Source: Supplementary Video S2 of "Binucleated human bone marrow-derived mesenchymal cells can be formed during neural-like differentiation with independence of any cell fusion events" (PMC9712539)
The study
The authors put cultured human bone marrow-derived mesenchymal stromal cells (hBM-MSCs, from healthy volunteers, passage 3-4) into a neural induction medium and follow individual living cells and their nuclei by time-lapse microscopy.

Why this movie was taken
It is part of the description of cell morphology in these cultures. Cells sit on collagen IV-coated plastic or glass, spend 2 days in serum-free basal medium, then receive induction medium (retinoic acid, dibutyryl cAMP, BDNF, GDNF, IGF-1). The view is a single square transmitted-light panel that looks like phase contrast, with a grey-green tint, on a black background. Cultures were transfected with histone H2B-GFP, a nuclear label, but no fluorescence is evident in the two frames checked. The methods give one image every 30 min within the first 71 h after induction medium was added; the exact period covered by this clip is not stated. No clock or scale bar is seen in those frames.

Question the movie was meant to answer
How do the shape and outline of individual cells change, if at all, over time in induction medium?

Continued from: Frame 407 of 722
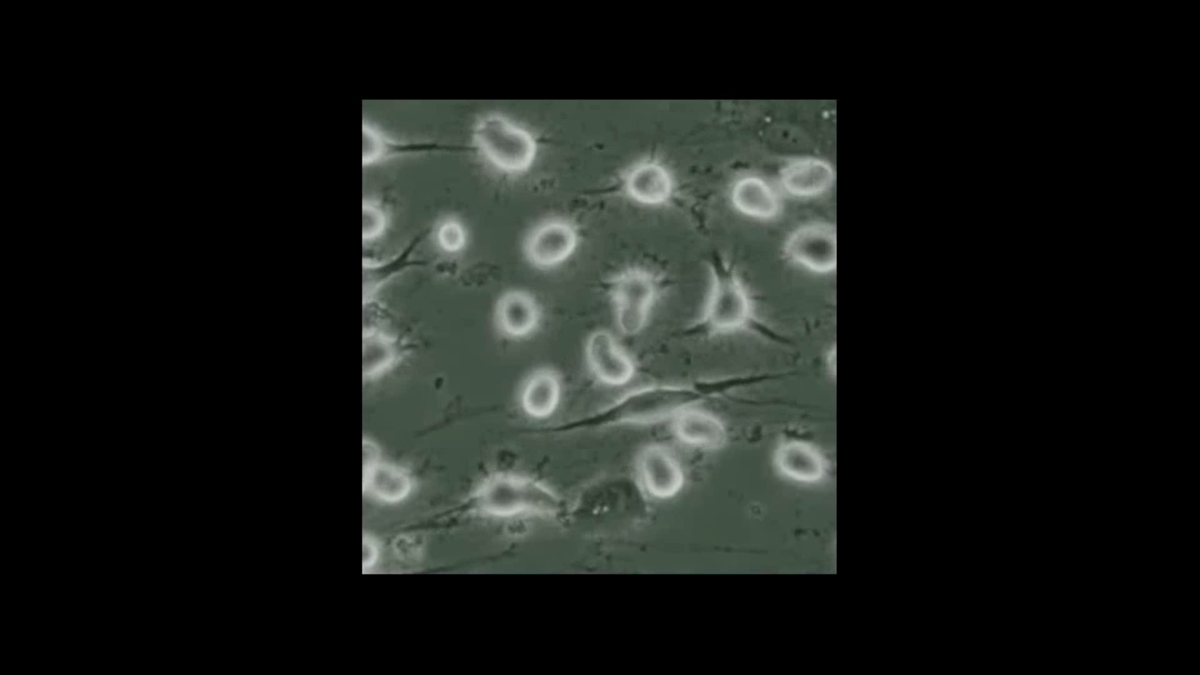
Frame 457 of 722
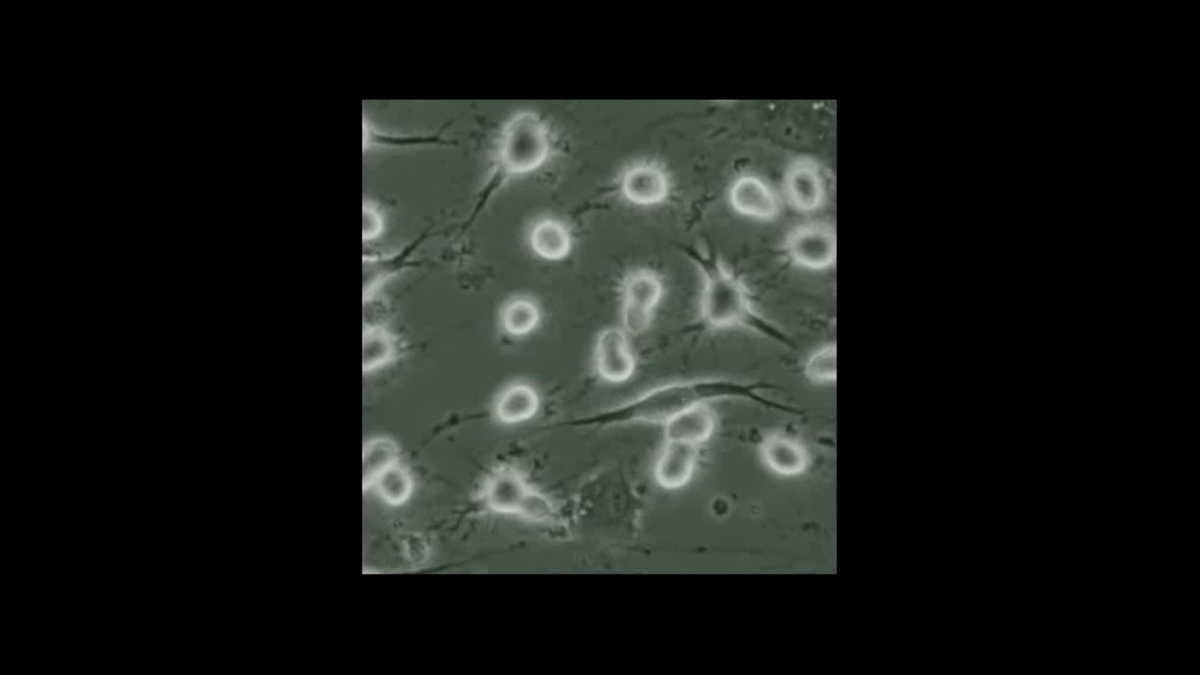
A second stromal cell now makes a new process, in the same order as the right-centre cell. The upper-left former starburst cell sends a hair-thin strand down and left where none lay before. The strand lengthens, then thickens into a tapered arm as the body rounds. Early tip adhesion followed by cytoplasm, and probably microtubules, entering the shaft would explain this. The right-centre cell keeps its arms: its forked upper process splays leftward, its lower-right arm extends and its lower-left tether fades.

The spindle's right arm forks, then its branch point shifts outward as cytoplasm fills the shaft and the lower branch becomes dominant. The arm is thus actively remodelled, not merely a remnant as I had implied.

Beneath it, two compact cells press together again and stay joined, and above it the middle cell's lobe meets the lobed cell below it end to end. The arrowed cell's taper becomes a blunt lobe again, so re-adhesion was incomplete. The flat granular cell near the lower edge now shows an oval, nucleus-like centre with dark, nucleolus-like spots, favouring respreading over degeneration. The small bright cell at left shrinks, turns granular and disappears, probably dying and detaching.

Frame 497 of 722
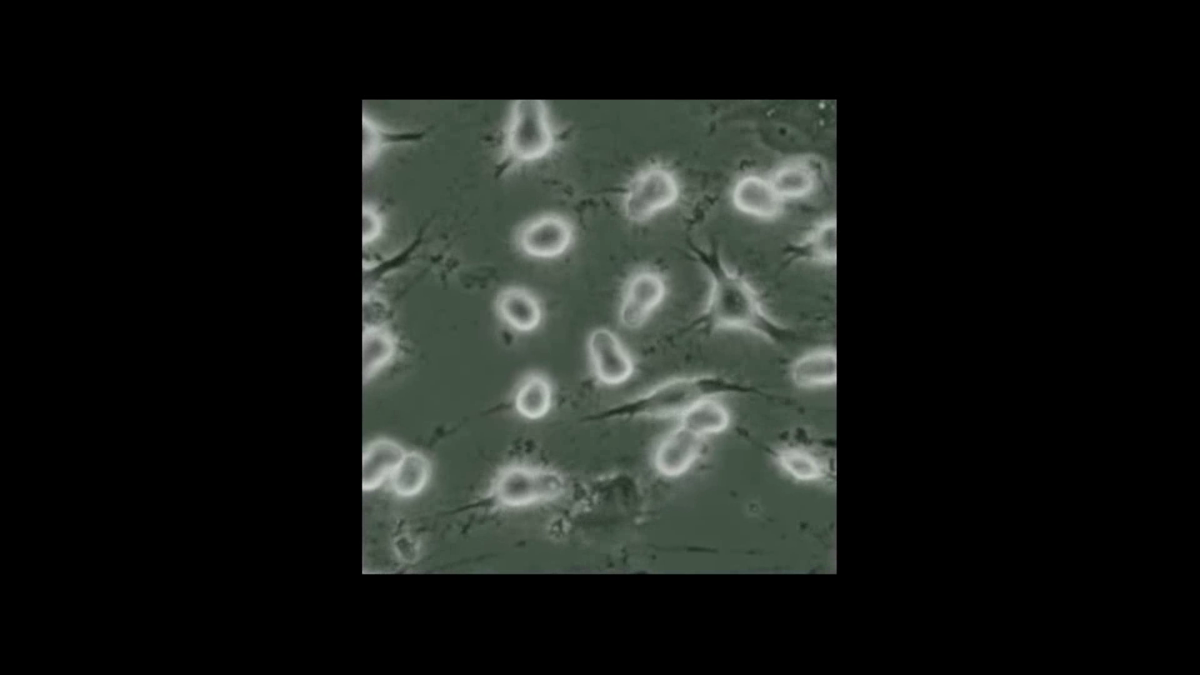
Process-building is proving reversible in these stromal cells: a cell can retract an arm as readily as it grew one. The former starburst cell gives up its new tapered arm almost at once, briefly re-extends it as a fine strand along the same line, then keeps only a short stub while a lobe pushes out the opposite way. My inferred tip adhesion and shaft support were therefore weak or short-lived. The spindle cell loses its upper right branch early, then both arms shorten and thin, suggesting that traction now exceeds tip adhesion.

The right-centre cell instead stays tripolar. Its lower-right arm frays, then becomes a shorter, broader taper, while its lower-left arm and forked upper process persist, so sustained multipolar anchorage probably stabilises this form. The lower-right cell narrows from round to bipolar with thin polar processes, and the right-edge cell shows short branched ones.

Lobing continues: the upper-centre cell bulges downward, while its left neighbour makes and reabsorbs a lobe quickly. The flat granular cell pulls in part of its margin and darkens beside clumped debris. Its nucleus-like centre stays visible for much of the interval, so this looks like contraction of a spread, living cell rather than breakdown.

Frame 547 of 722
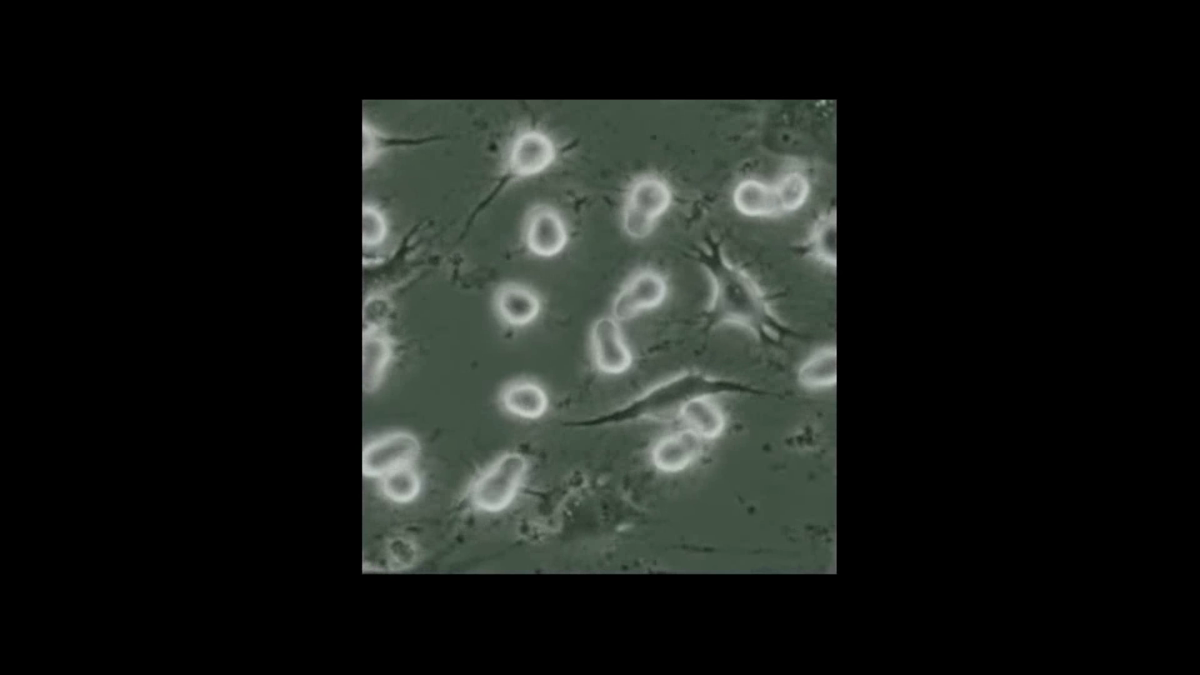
The process-bearing stromal cells are re-anchoring and flattening, while untethered ones keep reshaping lobes. The spindle cell reverses its retraction: its left arm lengthens again and its body loses its halo, though its right arm drops a side branch and shortens. The right-centre cell also thins, its margins bowing inward between branched anchors as expected of contractile cytoplasm held at fixed adhesions. Both now look more like spreading mesenchymal cells than maturing neurons.

The former starburst cell sends its lower-left strand out again, hair-thin first, lost once, then longer and thicker, as its upward lobe is absorbed and the body rounds. The repeated direction suggests residual adhesion or matrix left on that track.

The arrowed cell swings its lobe from right to upper right. The two lobed central cells meet end to end again and stay touching, but a junction cannot be inferred. The lower-right cell, whose bipolar shape I described as remodelling, quickly turns ragged and disappears, so that narrowing probably preceded detachment or death.

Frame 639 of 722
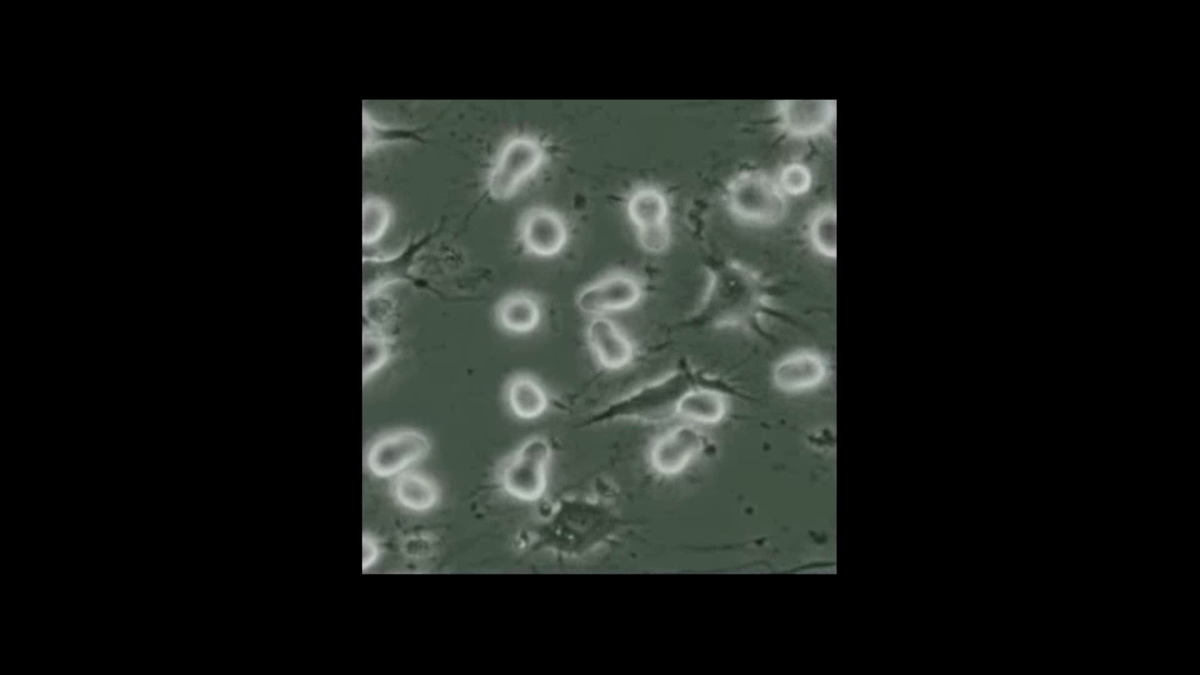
The stromal cells keep cycling between anchored and compact forms, and flat cells are still joining the collapse. The upper-right corner cell pulls in its scalloped margin gradually, then quickly becomes a haloed, spike-fringed body, as if its last adhesions failed together. The flat granular cell near the lower edge also draws in, with a clear oval nucleus-like centre, dark nucleolus-like spots and a spiky rim, as a living cell contracting between adhesions would.

The former starburst cell's second lower-left arm fades and a blunt lobe replaces it on the same side. The lobe probably marks the nucleus moving there, so the shared direction could be a lasting internal polarity or coincidence. The right-centre cell keeps its upper process for most of the interval, then loses it abruptly while several right-hand spikes remain. The spindle's left arm shortens into a broader taper. At the left edge, a cell lying mostly out of view extends a long lower branch and keeps its older forked arm.

The upper-centre cell holds its downward lobe as its neck narrows, without visible division; a nucleus with two lobes would give this outline. The central pair separates and meets again, so that contact is not a fixed junction.

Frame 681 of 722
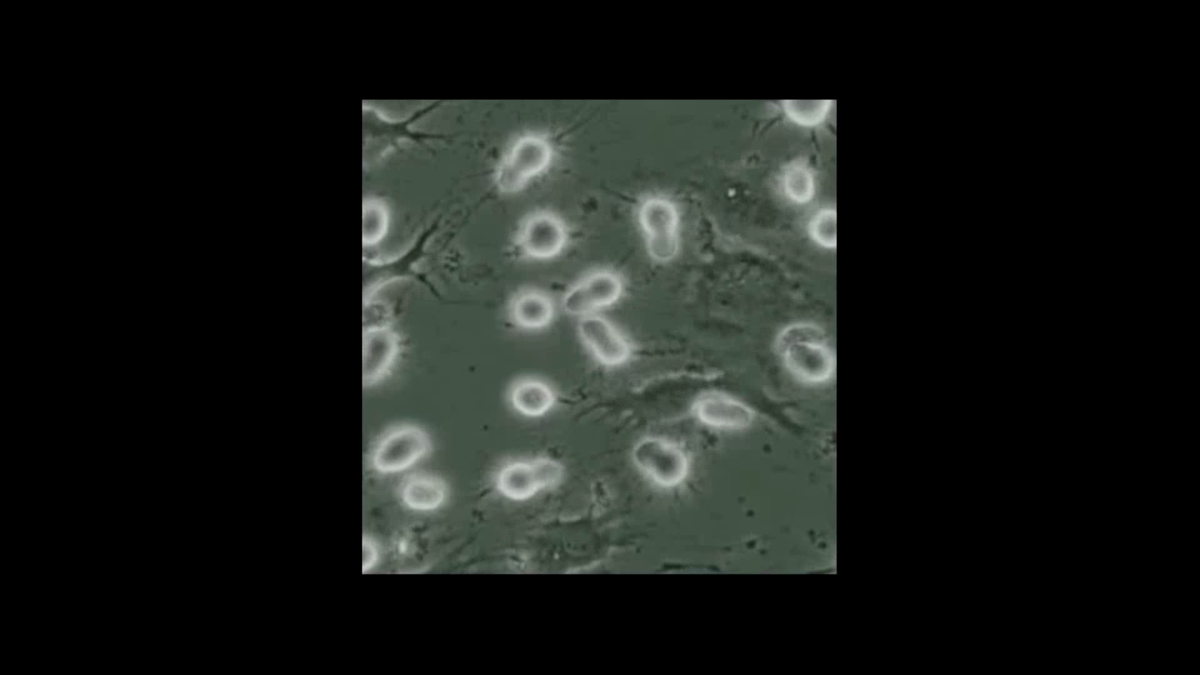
More stromal cells now reverse their collapse and spread flat again, so the compact form is not an endpoint. The right-centre cell goes first: it quickly loses its halo and spiky, multipolar outline, then its faint margin creeps outward around a granular centre. The left-hand member of the upper-right pair and the granular cell near the lower edge follow, and the spindle flattens last, after its right arm extends and thickens. Renewed integrin adhesion with protrusion at the margin probably outweighs contraction. Lysis could also remove a halo, but the broadening margins favour respreading, and in the study's labelled cells a flattened cell keeps its nucleus (Supplementary Video S15). The right-centre cell's arms were therefore not a stable neuronal form.

Most other compact cells stay compact and keep steering lobes; the formerly arrowed cell swings its lobe from above to the right. Beside the right-edge cell a granular, thinly rimmed body appears complete from one image to the next and then stays, more like a separate cell or remnant that has arrived than a lobe pushed out. Beneath the spindle, two cells press together, then part; the upper one slides along the spindle's right arm. Respreading is thus as unsynchronised as rounding.

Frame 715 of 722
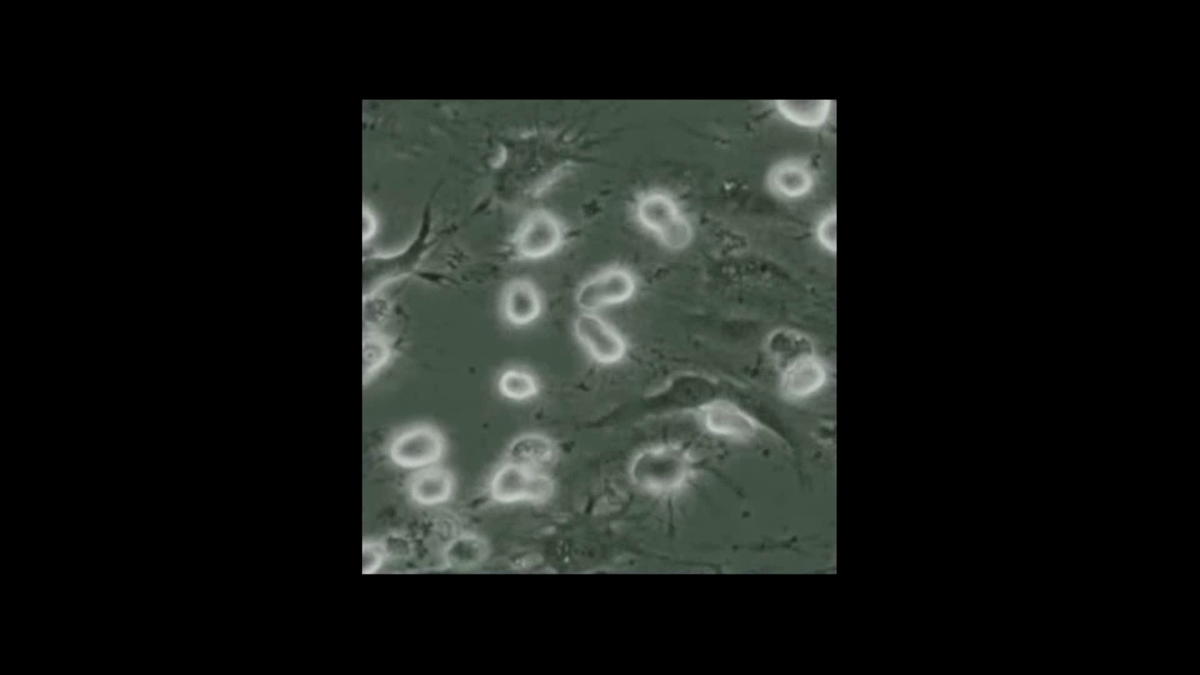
Respreading now reaches the former starburst cell, which took part in the early collapse. It holds its lobed, compact form for most of the interval, then quickly loses its halo, flattens around a granular centre and fans out fine radial spikes. The lower-right cell follows more gradually, darkening as spikes lengthen over bare substrate. Outward-growing spikes on flattening cells probably are filopodia seeding new integrin adhesions, whereas earlier spikes were often retraction fibres. The spindle smooths its ragged margins into one long curved arc, more mesenchymal than neuronal.

Other cells stay compact: the upper-centre cell swings its lobe to the lower right, and the central pair stays in contact. The small round cell shrinks, brightens and loses its tether, perhaps before detaching. The granular body beside the right-edge cell darkens and gains a sharp, lobulated boundary, so it may be a dying cell, and a similar body appears next to the formerly arrowed cell at the end. Shape still looks reversible and cell-specific, with no lasting neuron-like form among the cells followed; a left-edge cell keeps branched arms, but its body is out of view.

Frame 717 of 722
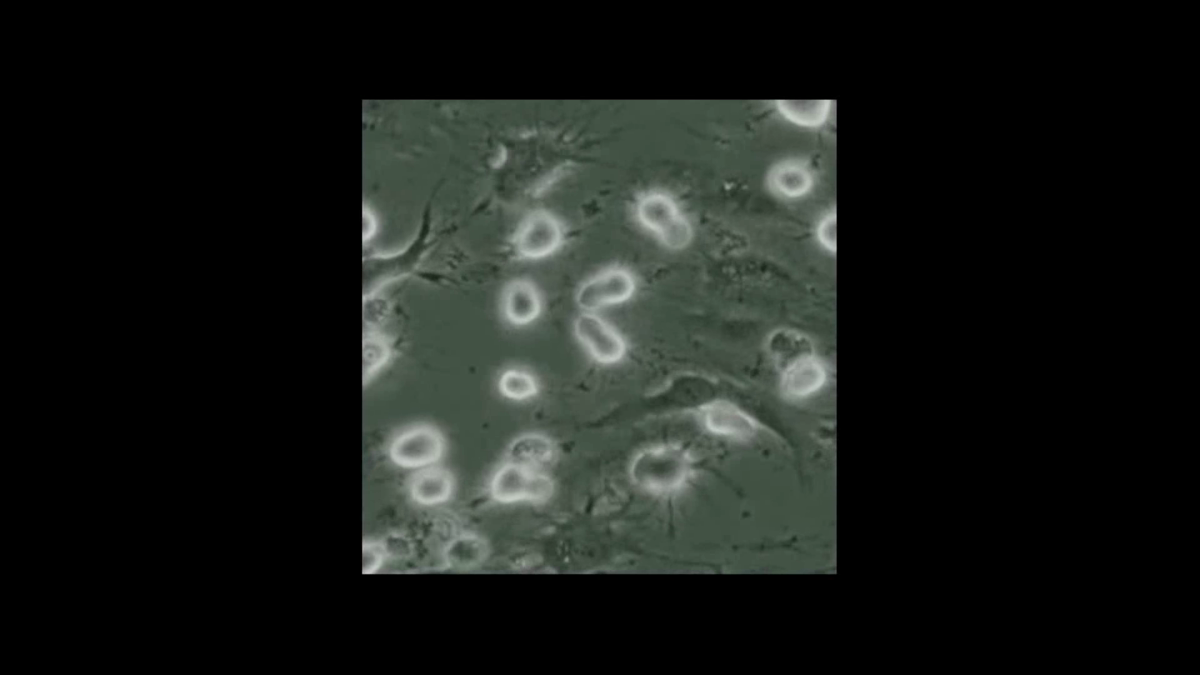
The stromal cells do not change over this very short interval. The lobed and round bodies, the flattened former starburst cell, the curved spindle and the cell pressed against its flank all keep their outlines and contacts. These few frames repeat a single time point, so the stillness is not evidence that the cells have settled or that their cortical and adhesive forces have reached balance.

The population therefore remains mixed, with compact, lobed cells beside spread ones and others bearing spikes. This fits cells moving between rounding and respreading on their own schedules, although this interval adds no new evidence for that. Nor does it resolve whether the dark, granular body at the right edge is dying.

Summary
Human bone marrow stromal cells balance adhesion, actomyosin tension and protrusion, and in induction medium that balance shifts back and forth. The clip holds 87 distinct images, about 8.3 frames each, so at the stated 30 min per image it spans about 43 h; the interval is taken from the methods. At frame 1 most cells are flat, aligned spindles. By frames 57-165 (about 3-10 h) they have rounded one by one, leaving anchored strands behind. Dibutyryl cAMP, relaxing stress fibres and adhesions, is a plausible driver: similar cultures given only retinoic acid and dibutyryl cAMP also round, and cells in basal medium do not become neural-like (PMC10848534). From about frame 93, and strongly by 223-365 (13-22 h), compact cells push out, steer and withdraw blunt lobes, most likely as the nucleus moves inside them. By frames 407-457 (24-27 h) two cells build new tapered processes, which later retract or change. One compact cell flattens again near frame 380 (23 h), and by frames 655-715 (39-43 h) several more lose their halos and spread, while most stay compact. A few cells become granular or disappear, probably dying or detaching.

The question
The movie answers clearly that individual outlines change, repeatedly and reversibly. Flat spindles at frame 1 become haloed round or oval bodies by frame 165. Lobes and fine new spikes coexist at frame 365. At frame 547 the right-centre cell is multipolar and thinning, and by frame 717 its site holds a flat, granular cell. Neuron-like outlines arise both by retraction (the starburst at frames 131-165) and by outgrowth (frames 407-457), but none followed became a lasting neuronal form; a left-edge cell keeps branched arms from about frame 130 onward, with its body out of view. The movie answers only partly what these changes mean: it has no visible markers, untreated control or clock, so it cannot establish neuronal identity, molecular cause or exact timing.

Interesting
1. Lobes persist and sweep around the cell body (frames 93-315). The nucleus probably makes them: in Supplementary Video S7 the H2B-GFP nucleus fills such a lobe and turns with it, the lobe is lost when the nucleus rounds, and lobes elsewhere are almost devoid of actin (PMC10848534). I am confident of the motion, fairly confident of the nucleus, and unsure what moves it. Disrupting nuclear-cytoskeletal links, or inhibiting myosin or microtubules, while tracking H2B-GFP would test this.

2. The former starburst cell sends an arm down and left, loses it, and re-extends it along the same line more than once (frames 429-563), with a lobe later on that side. Residual adhesions or deposited matrix may guide it, or internal polarity may persist. Confidence is low because this is one cell. Paxillin and centrosome imaging, plus laser removal of the track, could test this.

3. Respreading starts with one cell near frame 380 and spreads to several late (frames 655-715). Weakening cAMP signalling, renewed adhesion or adaptation could explain this. I am fairly sure of the respreading, since the first cell keeps a visible nucleus for the rest of the clip, and unsure of the trigger. Replenishing or washing out dibutyryl cAMP, with a PKA or RhoA sensor and an untreated control, would test it.

